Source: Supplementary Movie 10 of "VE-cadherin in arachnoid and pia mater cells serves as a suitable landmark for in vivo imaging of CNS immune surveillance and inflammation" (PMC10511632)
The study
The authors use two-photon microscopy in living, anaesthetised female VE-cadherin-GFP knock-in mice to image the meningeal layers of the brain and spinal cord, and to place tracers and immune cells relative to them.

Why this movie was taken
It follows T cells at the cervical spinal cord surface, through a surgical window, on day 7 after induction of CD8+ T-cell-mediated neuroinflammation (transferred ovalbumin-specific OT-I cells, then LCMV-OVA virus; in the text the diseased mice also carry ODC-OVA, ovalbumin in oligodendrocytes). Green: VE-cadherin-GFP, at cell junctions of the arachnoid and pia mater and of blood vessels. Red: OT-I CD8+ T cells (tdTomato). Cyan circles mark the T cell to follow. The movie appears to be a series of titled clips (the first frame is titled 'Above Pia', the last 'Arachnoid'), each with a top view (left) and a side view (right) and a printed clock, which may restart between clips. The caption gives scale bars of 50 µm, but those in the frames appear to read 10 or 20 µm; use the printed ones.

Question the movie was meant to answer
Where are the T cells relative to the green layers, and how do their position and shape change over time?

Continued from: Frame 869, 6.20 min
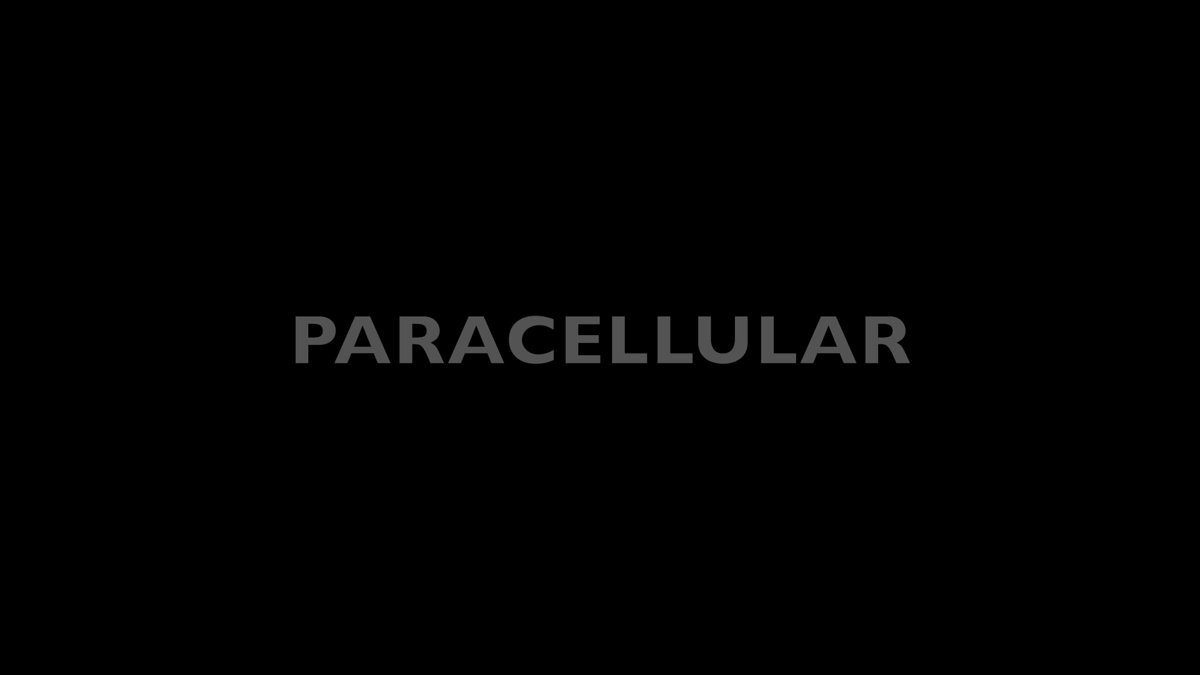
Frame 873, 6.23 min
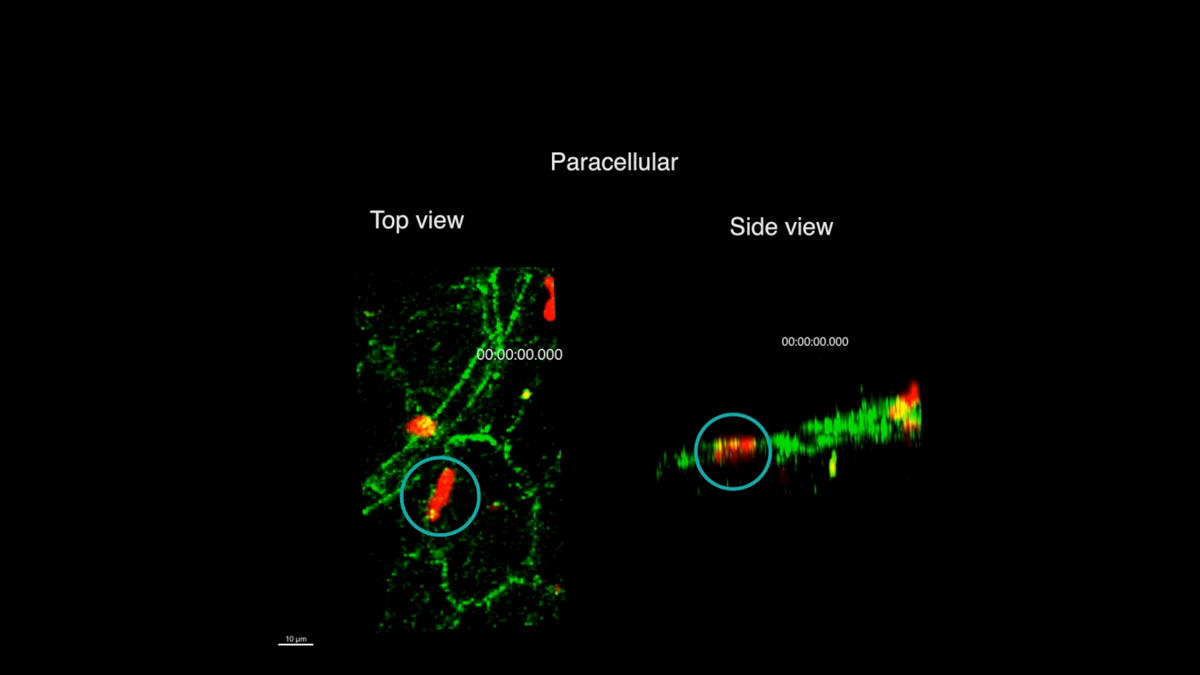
An OT-I T cell now lies within the pial junctional layer itself, the position a paracellular route requires, though passage is not shown. From above, the circled cell is about 15 µm long and 5 µm wide, lined up with the place where one side of a VE-cadherin-outlined territory should continue, between a stretch of junction above it and another below. It may have wedged into that border, or be crawling along it. The missing line is longer than the cell, so patchy VE-cadherin or the T cell's own signal could explain the gap without the junction having opened.

In side view the cell lies flat in the layer, its upper part overlapping VE-cadherin and its fainter lower part reaching slightly toward the cord. That differs from the T cell circled in the below-pia side view, which at first sat clear of the junctions. The clock has restarted at zero, so its direction and side of origin are unknown. A rounded neighbour overlaps the vessel-like lines, perhaps adhering to the wall.

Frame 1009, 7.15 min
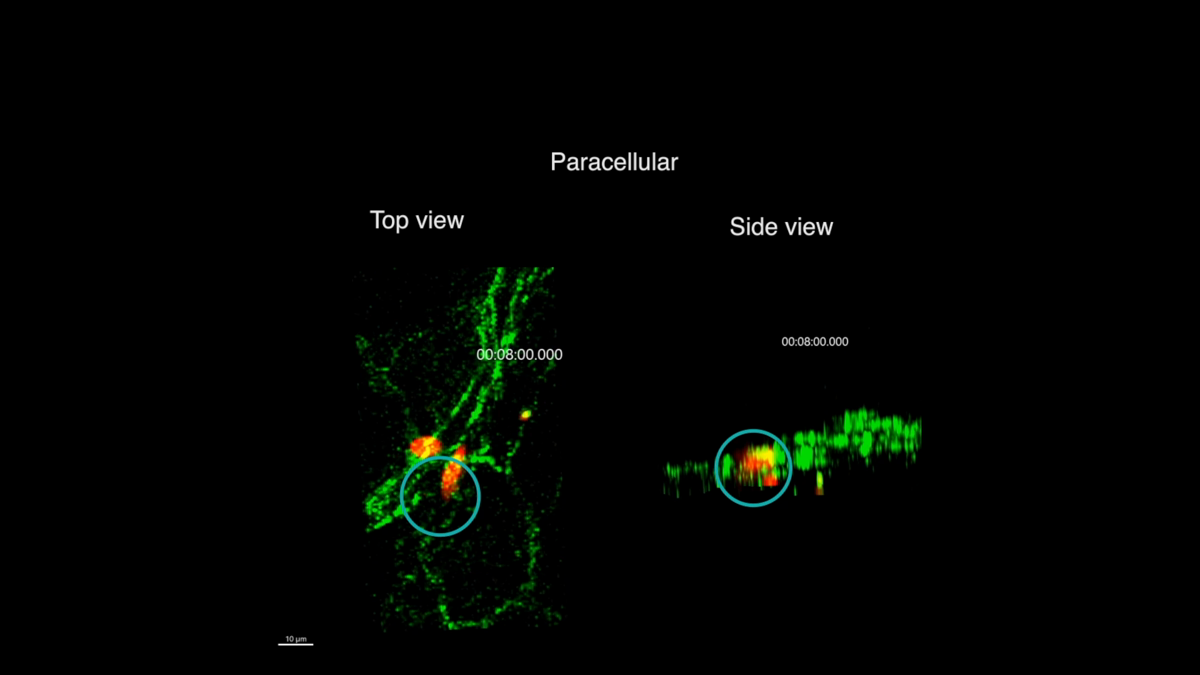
The circled OT-I T cell is crawling along the border between pial cells, and no passage through it is shown. It slides about 5 µm one way by 3 minutes, reverses, and by 8 minutes has advanced roughly 17 µm to the upper VE-cadherin junction, about 3–4 µm/min. These distances are relative to the junctions, which drift a few micrometres late on. Reversal with continued elongation suggests the cell is exploring, perhaps sampling adhesion or looser points along the border, although no opening is resolved.

VE-cadherin stays faint where the cell had lain, so its signal alone did not hide the line: the junction there is patchy, or not yet resealed if the cell had opened it.

In side view the cell remains within the layer. The deeper T-cell signal next to it at 8 minutes was already there by 2 minutes, beneath the junctions and cut off by the bottom of the imaged volume. Its position along the cord matches the rounded neighbour, so it is probably that cell rather than a descending lobe. The neighbour barely moves, consistent with firm adhesion, and this depth would place it under the pial junctions, perhaps against a vessel wall.

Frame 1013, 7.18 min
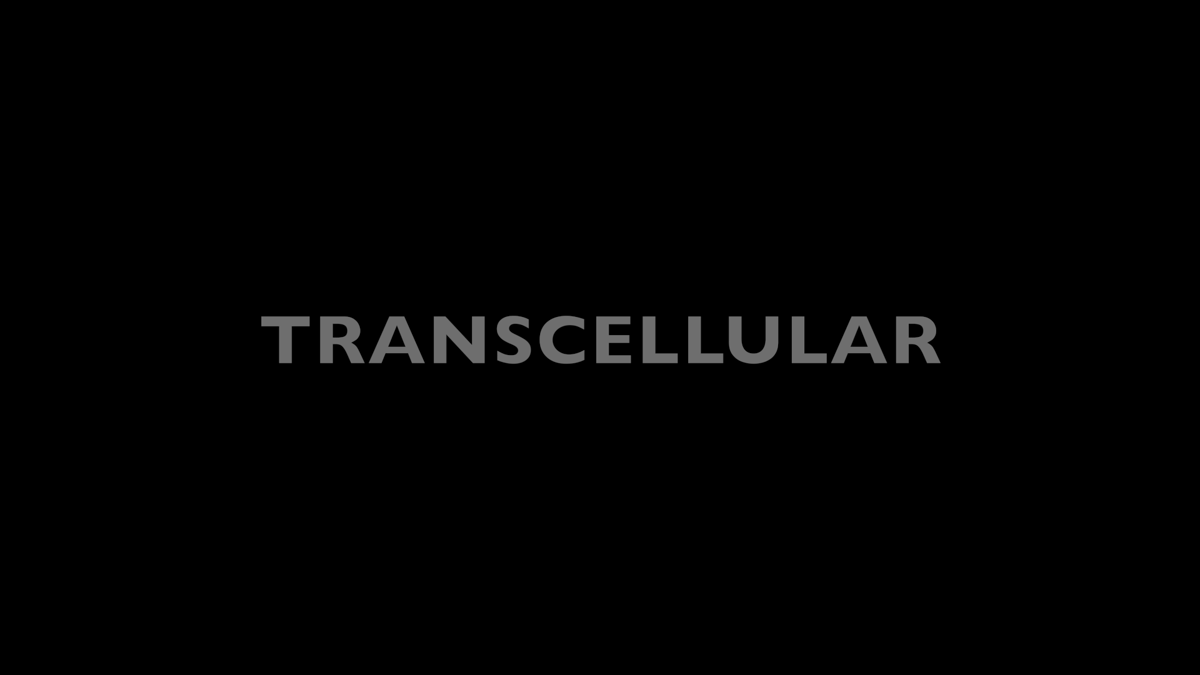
No OT-I T cell behaviour can be read here: the paracellular clip has ended with its circled cell still within the junctional layer, and a title card announces "transcellular". That clip therefore showed a cell at a pial border, not one changing sides.

A transcellular route would take a T cell through the body of a single pial cell. In blood vessel endothelium, leukocytes probe the surface with small actin-rich protrusions until a pore opens where the cell is thin, and inflammation that raises ICAM-1 can favour this path; whether pial cells allow it is less certain.

VE-cadherin can support this only by exclusion, because the cell body is unlabelled. A convincing T cell would sit inside a fully outlined territory, away from every border, and move from one side of the layer to the other. The patchy junction just seen is a warning, since a faint border could make a paracellular cell look transcellular.

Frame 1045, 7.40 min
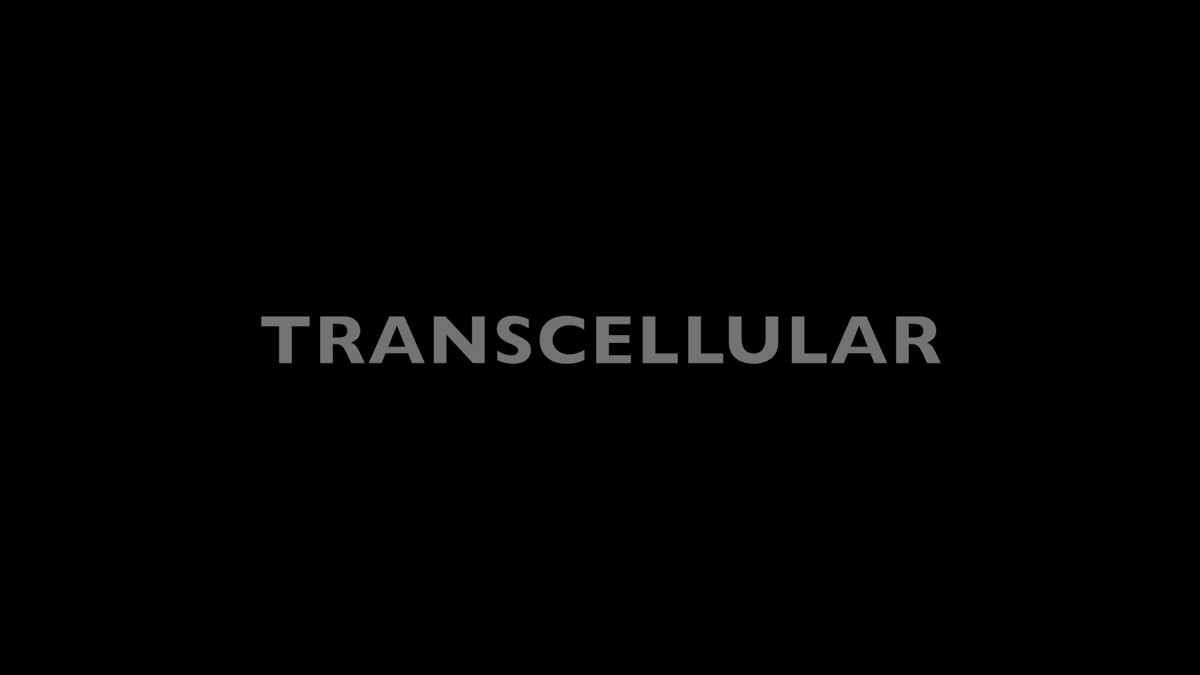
The T cells and pial junctions stay out of view while the "transcellular" title fades, so this interval shows no migration, pore or crossing.

Shape will help in reading the coming clip. The nucleus is the stiffest part of a T cell, and in other tissues it has to deform to pass a pore only a few micrometres wide, whether that pore lies between cells or through one. A crossing OT-I cell might therefore narrow at the layer, with a lobe on each side, and slow while the nucleus goes through. Pial cells are probably too thin for the side view to resolve, so a T cell pressed flat against one face could look embedded. Constriction followed by movement of the whole body to the other side would be much stronger evidence than position alone.

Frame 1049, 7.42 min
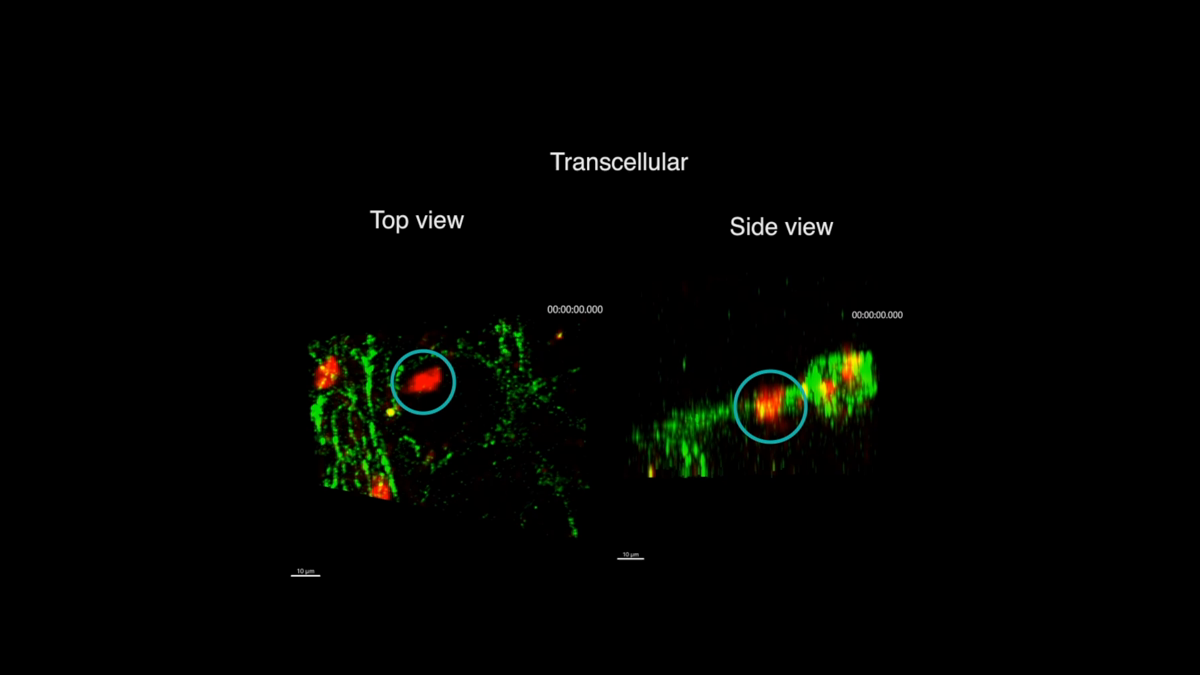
An OT-I T cell now lies at the level of the pial layer but away from any obvious junction, the position a transcellular route would require, though no passage is shown yet. From above, the circled cell is about 12 µm long, plump and slightly oblique, in a broad area with little VE-cadherin that is probably the body of a pial cell. Only scattered junction puncta lie a few micrometres away, and the outline around it is incomplete, so an undetected border beneath the cell remains possible.

In side view the cell fills the line of the layer, with VE-cadherin continuing on either side and T-cell signal extending above and below. Axial blur could produce that spread, and no waist marks a pore. Two neighbours overlap the thick, vessel-like VE-cadherin structure, perhaps in its lumen or against its wall. The clock has restarted at zero, so the circled cell's side of origin is unknown.

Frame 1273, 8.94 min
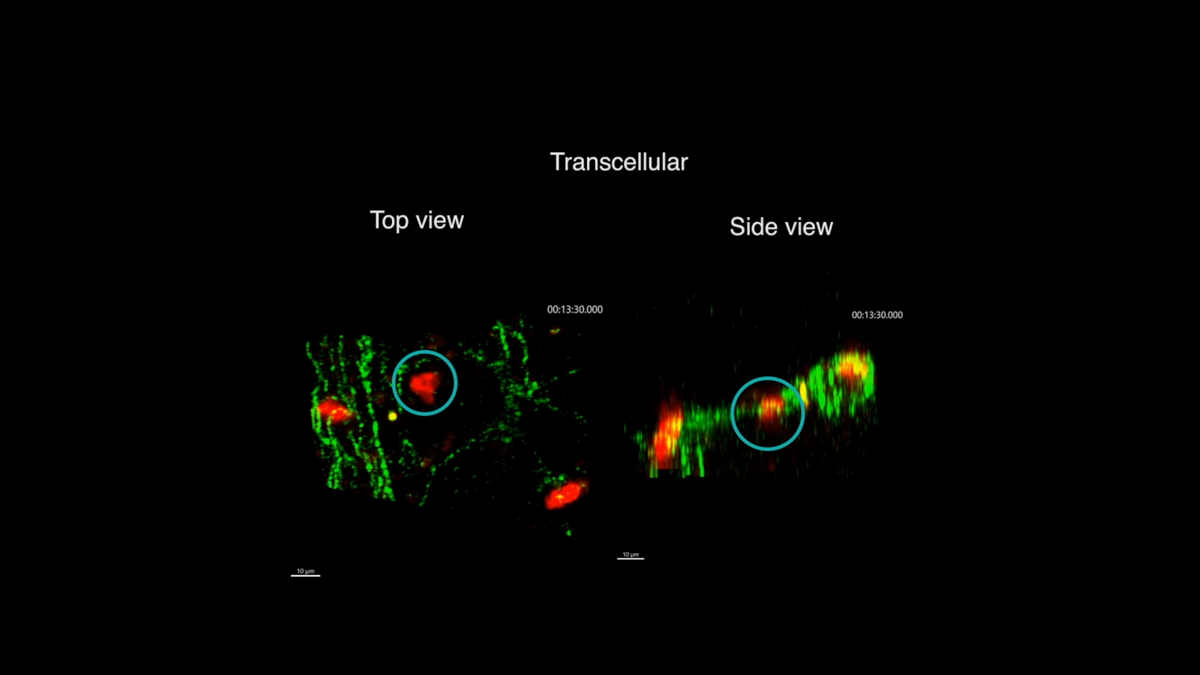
The circled OT-I T cell has effectively arrested at the pial layer. It shifts only a few micrometres in 13.5 minutes, yet lengthens, rounds up and becomes angular, so its cytoskeleton is still working. Adhesion, antigen on a nearby presenting cell or a slow attempt to breach the layer could each hold it. In side view it stays level with VE-cadherin, with no waist or change of side. "Transcellular" thus describes its position away from borders, not a witnessed passage.

Its neighbours remain mobile. One approaches on the cord side at about 10 µm/min, coming close to the circled cell by 4.5 minutes; the deeper signal then is this neighbour, not a descending lobe.

A second T cell lies at or above the layer from 4 minutes. Between 6 and 7.5 minutes the two neighbours line up in side view and look like one column spanning the pia. By 8.5 minutes they separate again, one above and one beneath, and signal above the layer is still there at 10.5 minutes. The column is therefore two cells on opposite faces of the pia, not a crossing. T cells along the vessel-like junctions keep changing position, suggesting trafficking along or inside the vessel.

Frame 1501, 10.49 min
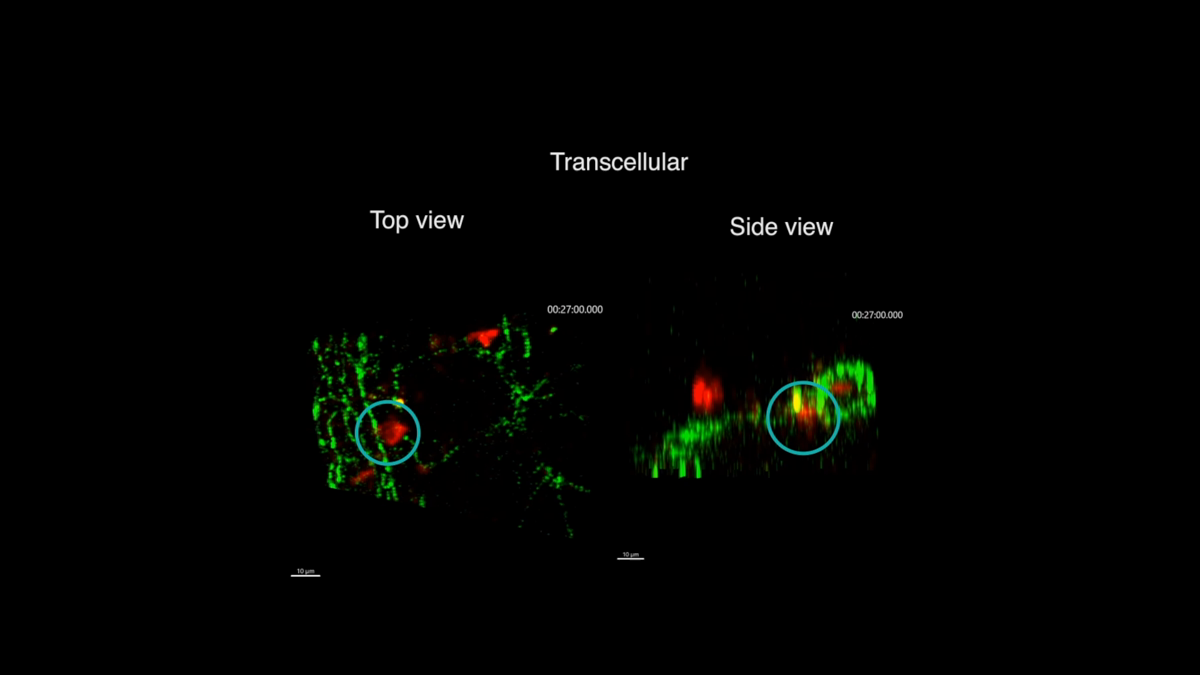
The circled OT-I T cell ends a roughly 20-minute pause and crawls off, so its arrest was temporary. It stays put until 20 minutes, draws out to about 15 µm and becomes two-lobed by 22–22.5, then is compact again at 27 minutes. It covers about 25 µm in 7 minutes, near 3–4 µm/min, ending against the vessel-edge VE-cadherin line. Weakened adhesion or a finished antigen scan could release it.

In side view it travels along the layer, with some signal extending cordward at the end, but no waist or clear change of side appears. Sliding along one face of a thin pial cell therefore still fits as well as transcellular passage.

Meanwhile the space above the pia becomes active. From 22.5 to 24 minutes T-cell signal about 10–20 µm above the layer appears only as flat, sideways streaks, as if cells shifted position within one depth scan; drifting in cerebrospinal fluid or very fast crawling could do this. From 25.5 minutes a compact T cell is centred about 10 µm above the layer, perhaps one that has settled. The VE-cadherin arch seen from the side probably is the vessel in cross-section. T-cell signal inside it strengthens the case for cells in the lumen or on its inner wall, where they change position between time points.

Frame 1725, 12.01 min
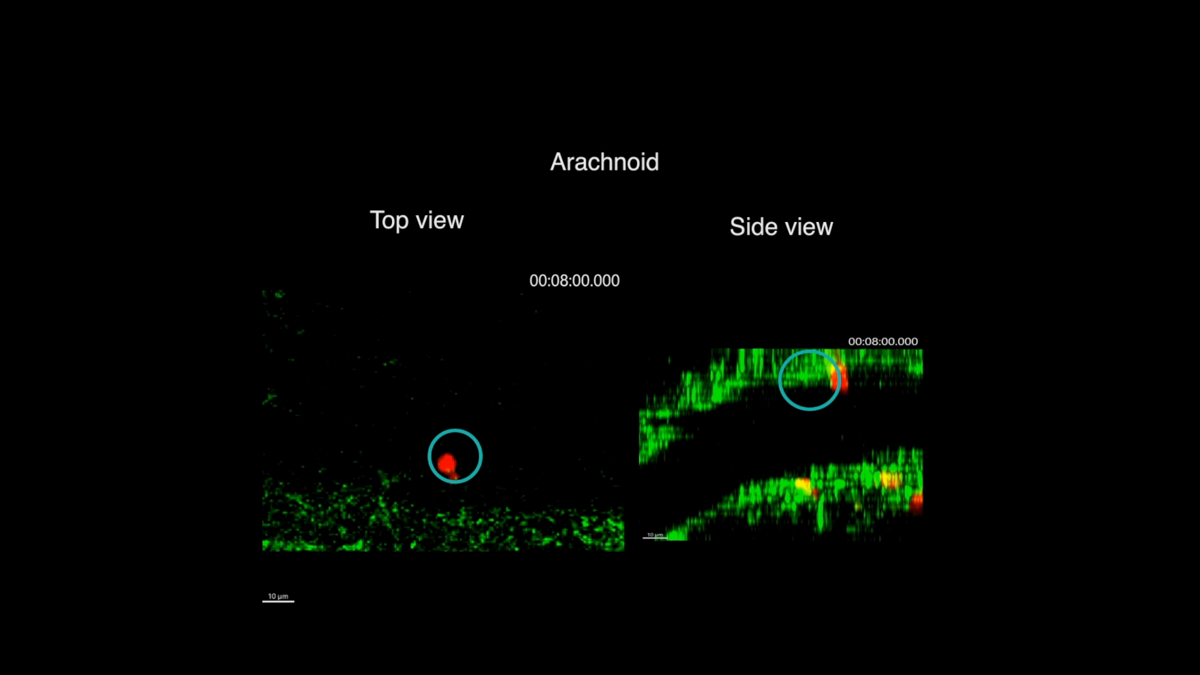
The OT-I T cells are now shown at both boundaries of the subarachnoid space. In side view, two VE-cadherin-GFP sheets, evidently arachnoid above and pia below, flank an unlabelled space. The circled cell sits at the arachnoid's inner face, overlapping its junctions and projecting partly into that space, while other T cells overlap the pia. This suggests adhesion to the arachnoid, but not passage toward the dura.

From above, the cell sways by up to about 8 µm between 3.5 and 7 minutes with almost no net progress, changing from two-lobed (or two touching cells) to rounded with a short tail. In side view at 8 minutes both sheets sit about 10 µm deeper and the T cell has gone with them, shifting about 30 µm sideways. A T cell in the pia probably shifts sideways too, so this is tissue movement rather than descent or crawling. The top view cannot check it, because it still shows the 7-minute picture.

The transcellular clip ended with the circled cell beside another T cell at the vessel edge, still without a demonstrated crossing.

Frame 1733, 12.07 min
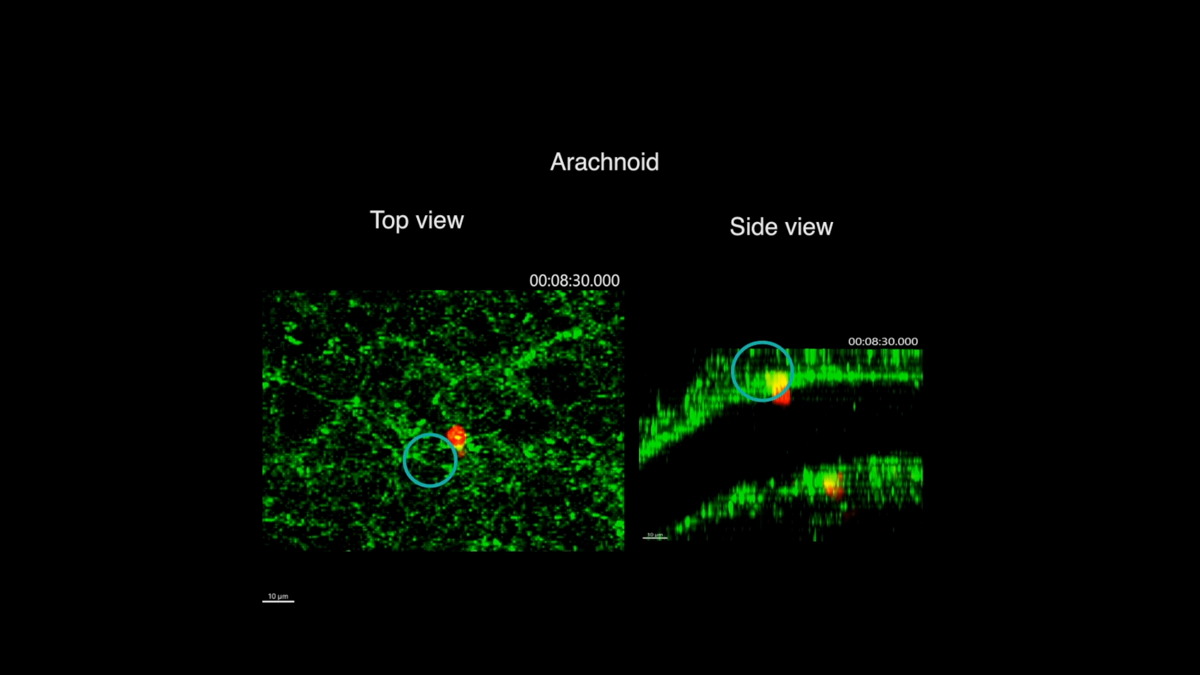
The circled OT-I T cell remains anchored to the arachnoid's inner face, with no sign of passage. Over 30 seconds, in side view, its upper part overlaps VE-cadherin while its lower end still projects a few micrometres into the subarachnoid space. It shifts about 25 µm along the membrane in that view, but a T cell in the pia apparently shifts by the same amount in the same direction. Two cells on separate membranes would hardly crawl in step that fast, so the tissue probably moved. From above, the cell lies only about 8 µm from its last distinct position, still rounded with a short tail, but that view was not refreshed at 8 minutes, so the comparison spans longer than these 30 seconds and does not conflict.

VE-cadherin puncta now fill the top view because more of the arachnoid has come into the imaged volume; junctions could hardly assemble so quickly. The cell stays attached through this movement, consistent with firm adhesion. The circle's final offset is not migration, since the clock and cell are unchanged.

